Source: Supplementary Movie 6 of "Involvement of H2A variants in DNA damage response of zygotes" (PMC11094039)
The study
The authors made knockout mice lacking the histone variant H2AX or TH2A, exposed one-cell embryos (zygotes) to γ-rays in the G2 phase of the first cell cycle, and tested whether either variant matters for the response to DNA damage.

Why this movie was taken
It compares wild-type (WT) zygotes with TH2A-deleted zygotes (TKO; oocytes from knockout females, wild-type sperm), each given 0 or 10 Gy. Live imaging was done with a CytoSMART Lux2 device; the images are greyscale, with no fluorescent marker described. Four labelled rows of round compartments, about three embryos in each, are boxed: from top, WT 0 Gy and TKO 0 Gy (green boxes), WT 10 Gy and TKO 10 Gy (red boxes). The coloured boxes are only labels. Printed text gives one image every 15 min, from 13 to 60 hours post-insemination (HPI). No running clock or scale bar. Icons at left belong to the software display.

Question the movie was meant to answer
When do zygotes of each genotype make their first division, with and without irradiation, and does loss of TH2A make any difference?

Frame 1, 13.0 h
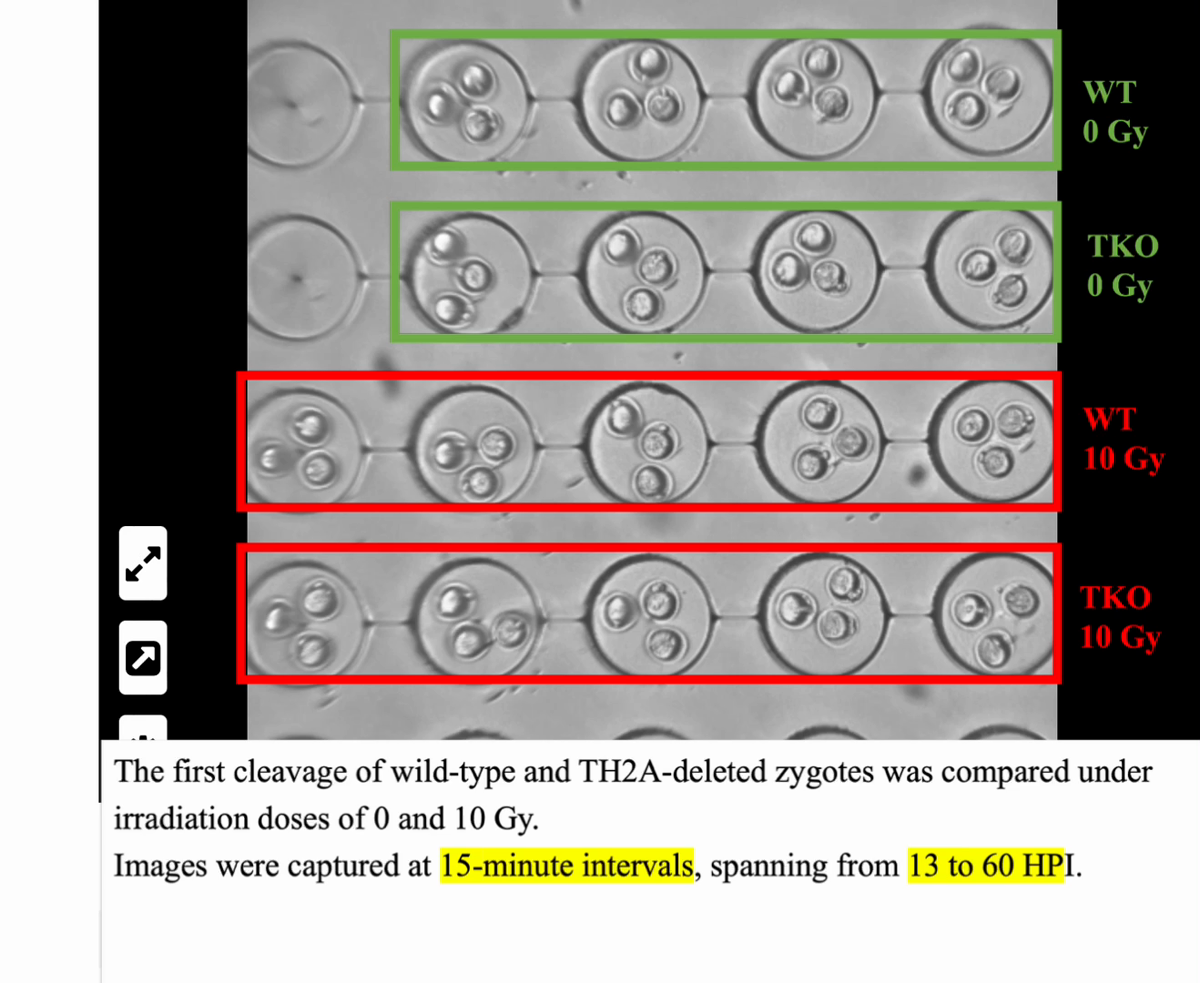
Each compartment holds about three mouse zygotes, each a single large cell inside a clear zona pellucida, many with a small polar body left from meiosis beside it. At this stage maternal and paternal genomes normally lie in separate pronuclei. After replicating their DNA the zygotes pass through G2, then Cdk1-cyclin B drives pronuclear breakdown, spindle assembly and cleavage into two blastomeres without growth. Because the embryonic genome is barely active, the cell relies mostly on proteins and mRNAs stored in the oocyte. TKO zygotes should therefore lack maternal TH2A, although the sperm brings a wild-type allele.

Gamma-rays break DNA, and in most cells ATM/ATR-Chk signalling then holds Cdk1 inactive, delaying mitosis while repair proceeds. Dosing in G2 asks whether the zygote can do this just before its first division, and whether TH2A matters for that delay or for undamaged division.

At 13 h all four groups still look one-celled: I see no cleavage furrow or pair of equal blastomeres, and irradiated zygotes are as round and intact as controls. That fits G2, but pronuclei are not clear enough to stage them, and DNA damage itself is invisible without a marker. The readout will be when each cell cleaves.

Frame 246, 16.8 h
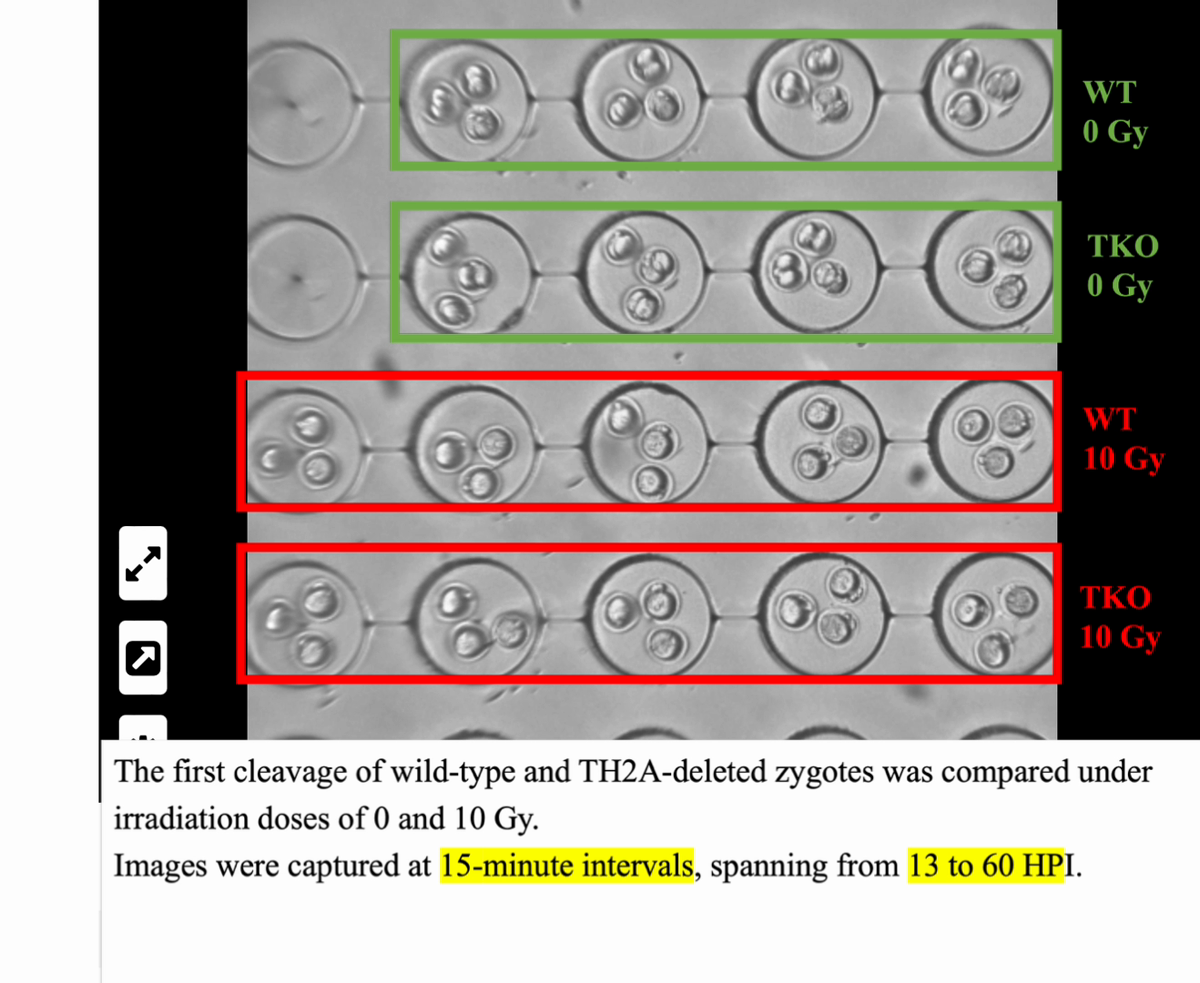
The unirradiated zygotes have left the first cell cycle while the irradiated ones are held back. Clefts split the 0 Gy cells of both genotypes into two similar blastomeres inside an unchanged zona, from about 13.3 h in TKO and 13.7 h in WT. The WT cells cleave by about 14.7 h and the TKO cells by about 15.4 h, although one or two out-of-focus cells are hard to read. Each cell goes from round to two-celled within one or two 15 min images, fitting a fast actomyosin furrow after spindle assembly. The small stagger probably reflects imperfectly synchronous fertilisation and S phase.

TKO zygotes cleave in the same window as WT (medians about 14.2 and 14.4 h), so maternal TH2A does not seem needed for a timely undamaged division.

Neither 10 Gy group shows a cleavage. These cells stay round and intact, and in a few of them, of both genotypes, a spot or ring inside the cytoplasm, probably a pronucleus with its nucleoli, is still there at 16.8 h. That favours a G2 checkpoint keeping Cdk1 inactive over an arrest within mitosis, though most nuclei are unclear. So far, TKO zygotes delay like WT.

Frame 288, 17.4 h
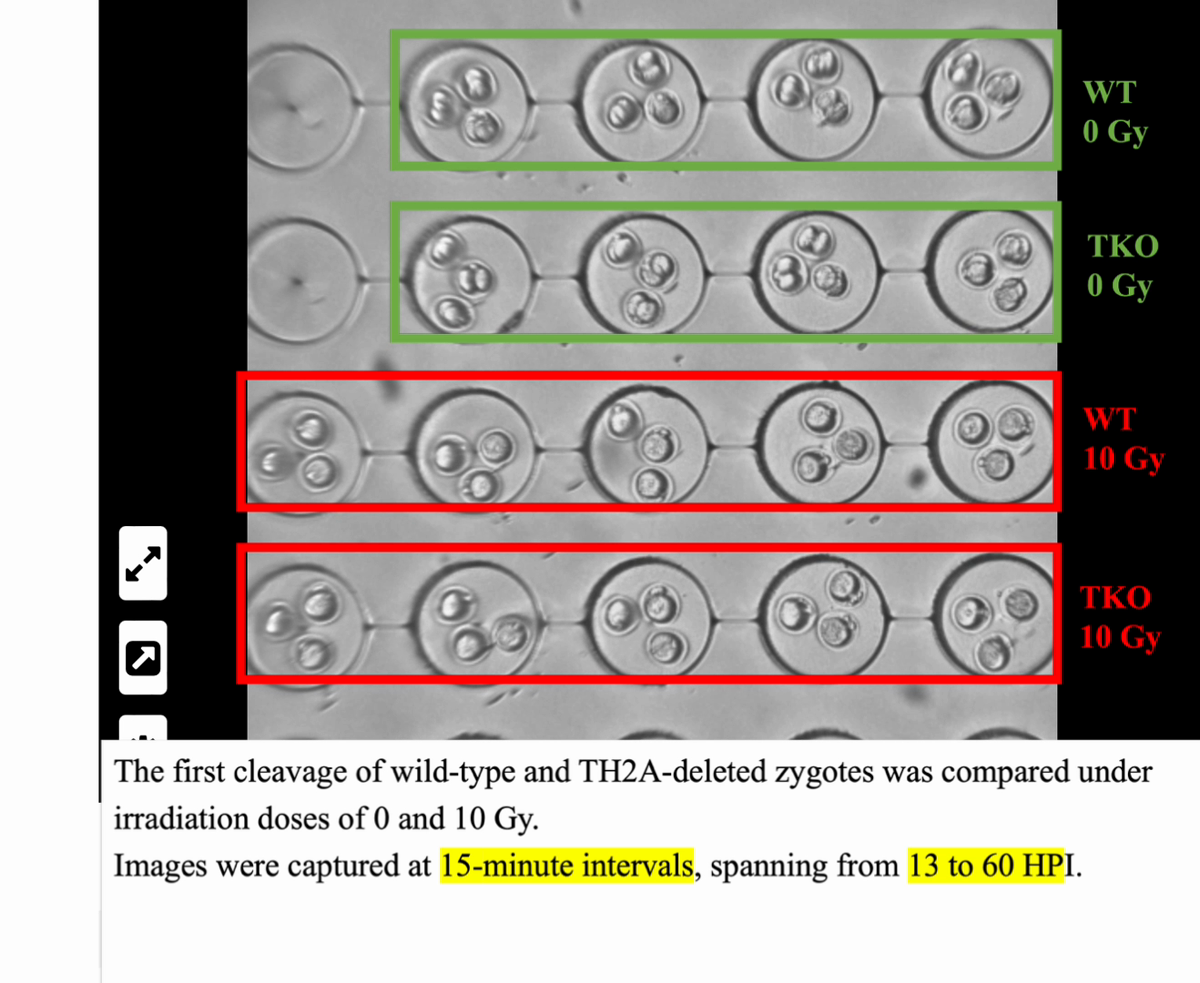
The system barely changes over these roughly 40 minutes. Unirradiated embryos that have already cleaved stay as two blastomeres. In one TKO 0 Gy embryo the boundary between the sisters looks a little clearer, which probably reflects the blastomeres settling after cytokinesis, though a small rotation or focus shift could look the same. I cannot identify a new division with confidence, and none of the daughters divides again. That is expected, because the mouse two-cell stage normally lasts most of a day, during which the embryo replicates its DNA and strongly activates its own genome.

Irradiated zygotes of both genotypes still show no convincing furrow and remain round and intact. Their lag behind the earliest control cleavages has therefore grown to more than three hours. The block is still holding in TKO as in WT, but only the time at which each group eventually cleaves can show whether TH2A alters its length.

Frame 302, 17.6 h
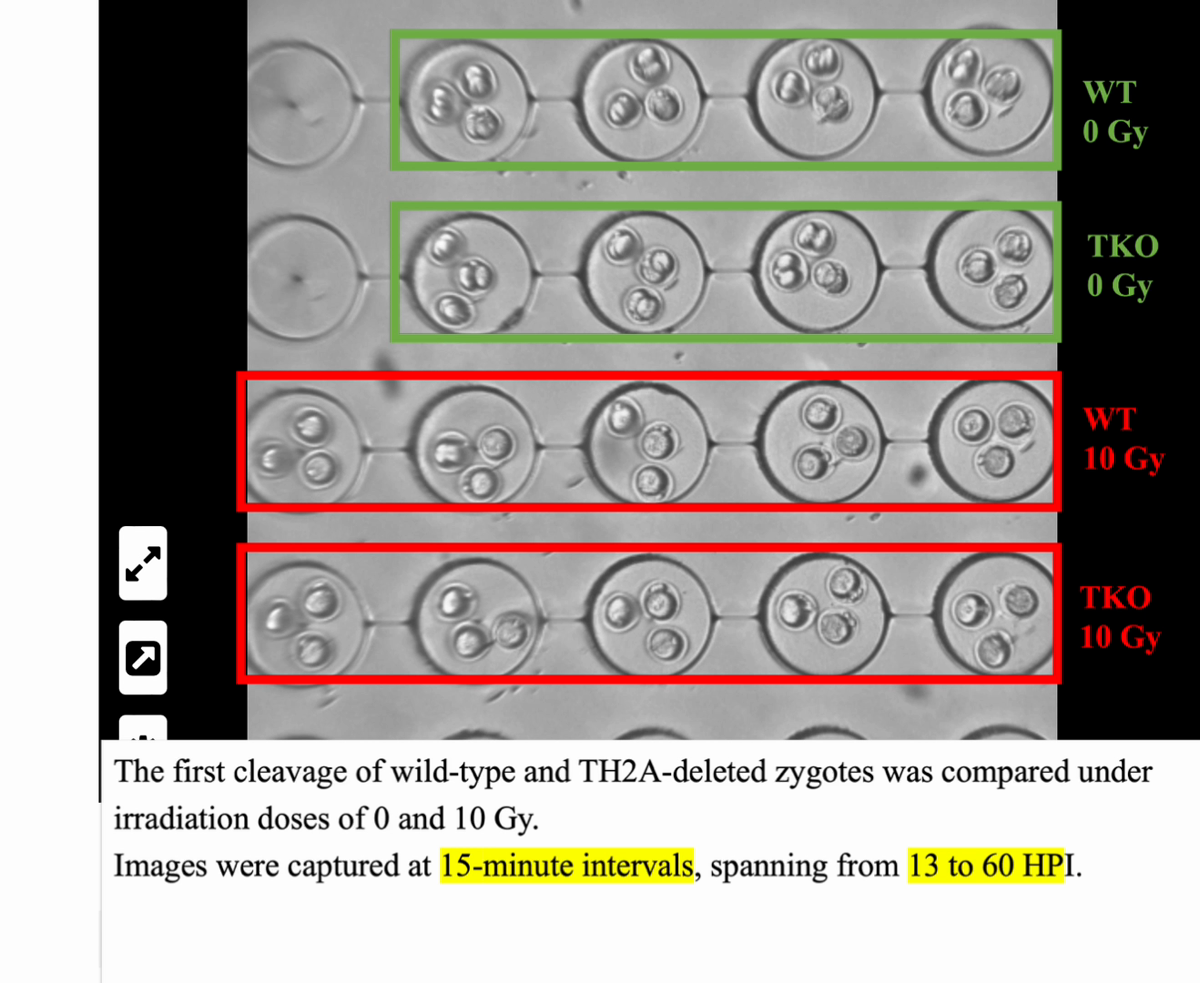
One irradiated WT zygote now seems to be escaping the block and dividing. In the second WT 10 Gy compartment, the cell farthest from its two neighbours was round at 17.4 h and now looks like two similar lobes separated by a cleft, a change completed within about one imaging interval. That speed fits a cleavage furrow closing after the spindle has separated the chromosomes. If so, Cdk1-cyclin B must already have been activated, probably because checkpoint signalling weakened after repair or was overridden despite remaining breaks. The cell is slightly out of focus, so rotation or a shape change remains possible unless the two lobes persist.

The other 10 Gy zygotes, including all the TKO ones, still look single and intact. This cell would be a little over 4 h behind the earliest controls and about 3 h behind the typical one, suggesting delay rather than permanent arrest. One early WT cell cannot reveal a TH2A effect, since zygotes also varied in timing without irradiation. Already cleaved control embryos remain at two cells.

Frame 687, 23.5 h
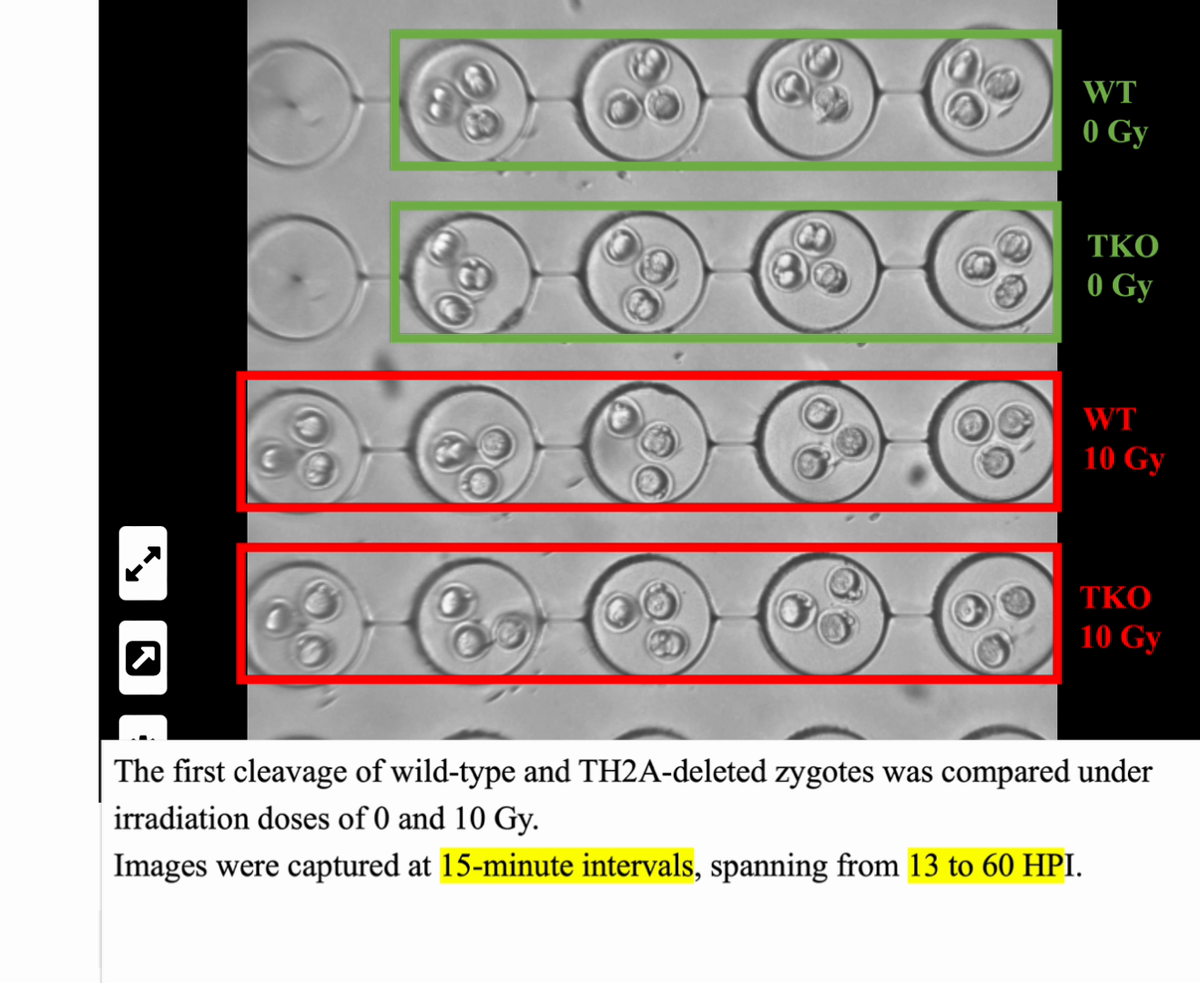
Three more irradiated zygotes now escape the block, one TH2A-deleted and two WT. In the third TKO 10 Gy compartment, the lowest cell is round at 18.2 h and has two similar lobes by about 18.6 h. In the first WT 10 Gy compartment, the lower cell splits into two lobes near 18.7 h. In the third WT compartment, the cell between its two sisters changes near 19.2 h from a round, grainy cell to two overlapping profiles. All keep these forms through 23.5 h, and so does the early WT cell from 17.6 h, which strengthens the reading of completed cleavages. Cdk1-cyclin B was therefore probably reactivated in these four, although division does not show that their DNA was repaired.

After 19.2 h the release stops: no other irradiated cell changes, and the rest of both genotypes stay single and intact about ten hours after the first control cleavages. Perhaps these few cells carried less damage or were closest to mitosis when irradiated. Three early dividers in WT against one in TKO are too few to suggest a TH2A effect. Controls remain at two cells, as expected for this long cycle.

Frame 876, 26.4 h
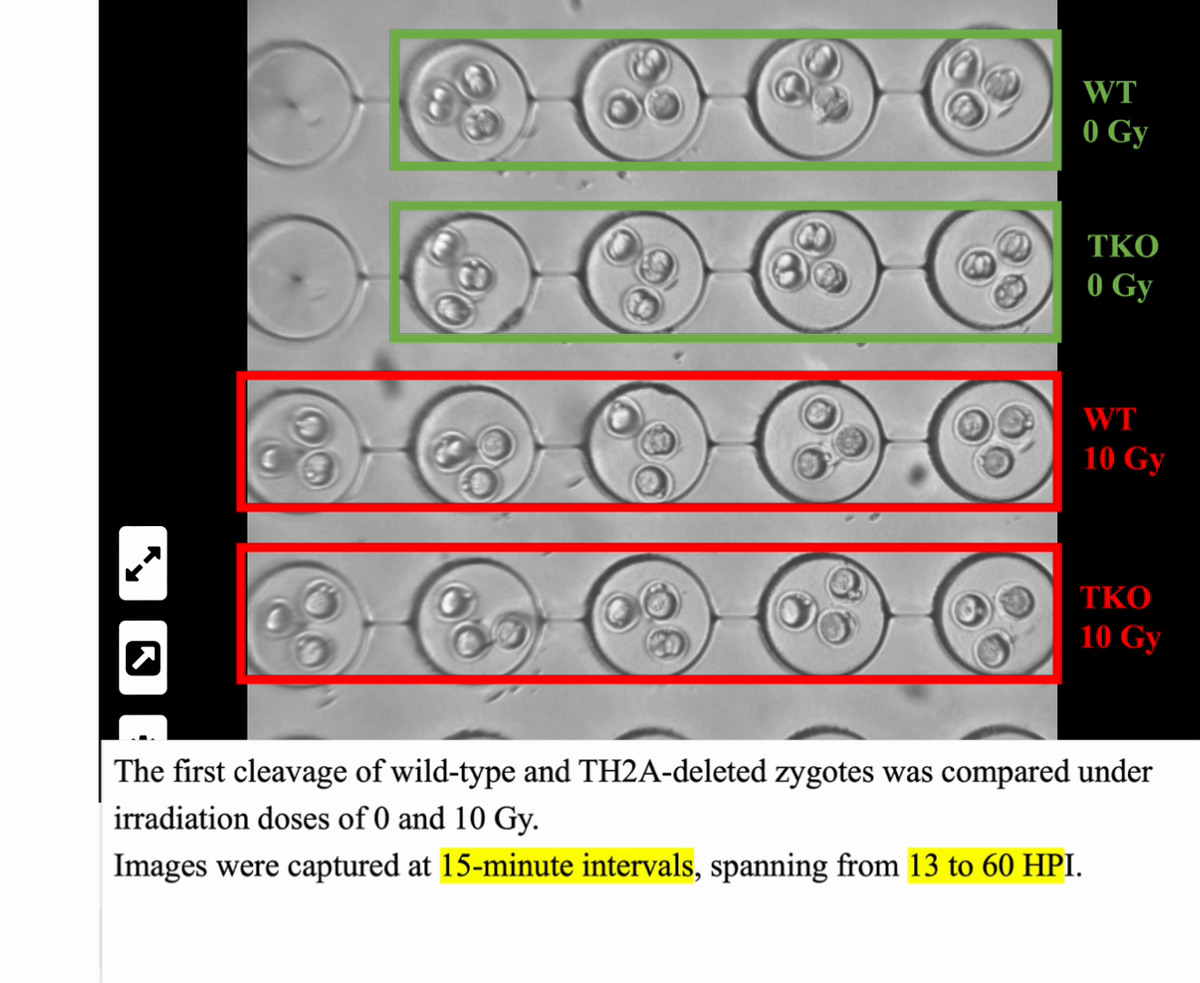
No further irradiated zygote escapes the block in this interval. In the third WT 10 Gy compartment, the cell between its two sisters shows its internal boundaries as parallel lines from about 25.0 h. It had already become two overlapping profiles near 19.2 h, so its blastomeres have probably turned or settled inside the zona rather than cleaved now. The other early dividers, two WT and one TKO, also keep two lobes.

Every other 10 Gy zygote of either genotype stays single, round and intact, about 13 h after the first control cleavages and 7 h after the last release. The few early divisions therefore did not lead into a steady trickle. Most cells seem to be under a firm hold, probably because checkpoint kinases keep Cdk1 inhibited while breaks persist. The ring or spots inside a few of them, probably pronuclei, are still visible, which fits a stop before mitosis.

Cleaved controls stay at two cells while they replicate their DNA and activate their genomes. Nothing separates TKO from WT here.

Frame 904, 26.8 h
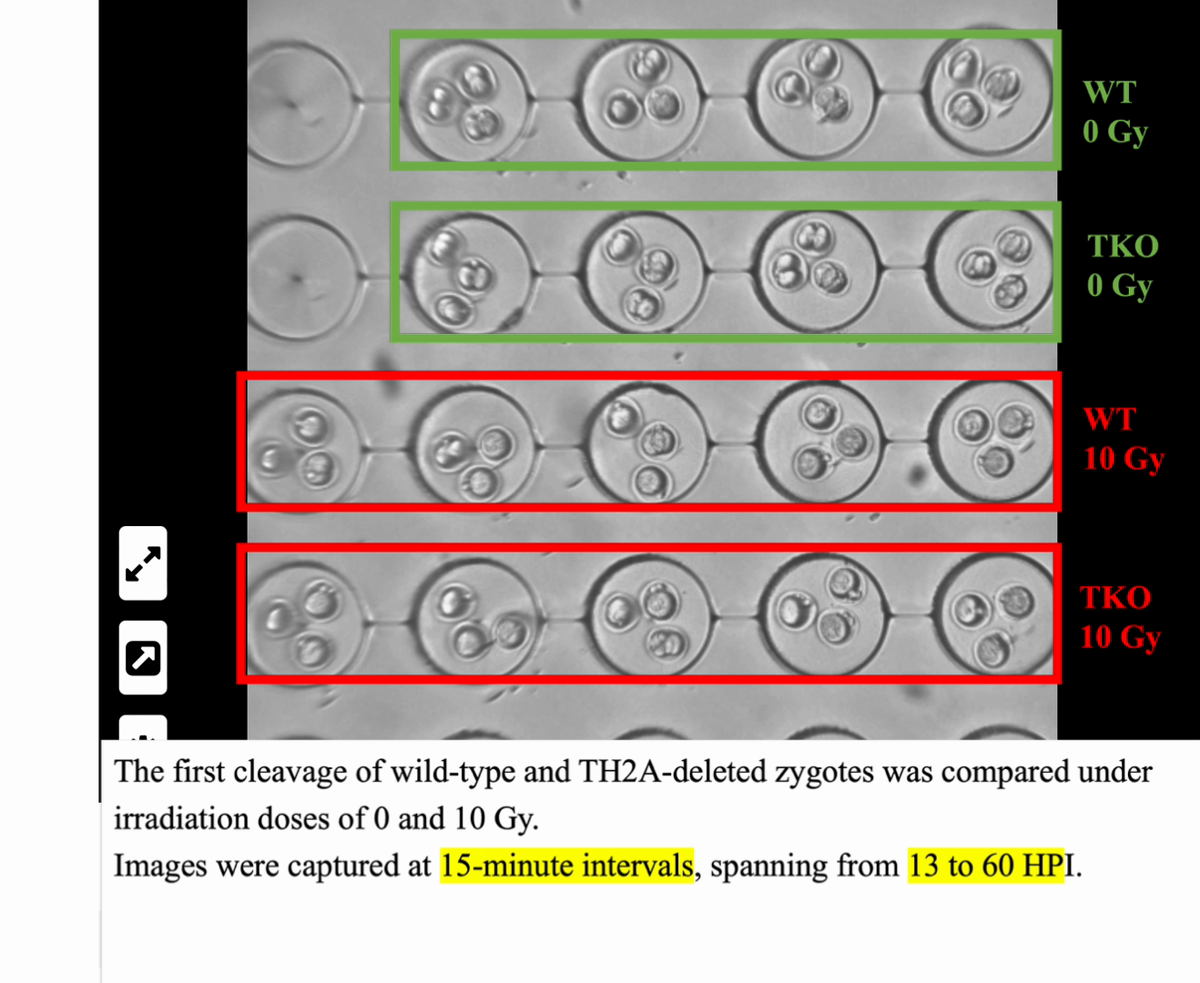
No zygote visibly changes state over these roughly 25 minutes, so the radiation block is still holding in most 10 Gy cells of both genotypes. They remain single, round and intact, more than 13 h after the first control cleavages. Since a normal furrow forms within about one or two sampling intervals, cells paused this long are probably still held before mitosis by Cdk1 inhibition. In a few of them a ring or spot that is probably a pronucleus is still present, which supports this; in most the nuclei are too indistinct to judge.

The three WT cells and one TKO cell that cleaved early keep their two lobes or internal boundaries. Unirradiated embryos stay at two cells in both genotypes, as expected partway through the long second cycle. Nothing here separates TKO from WT.

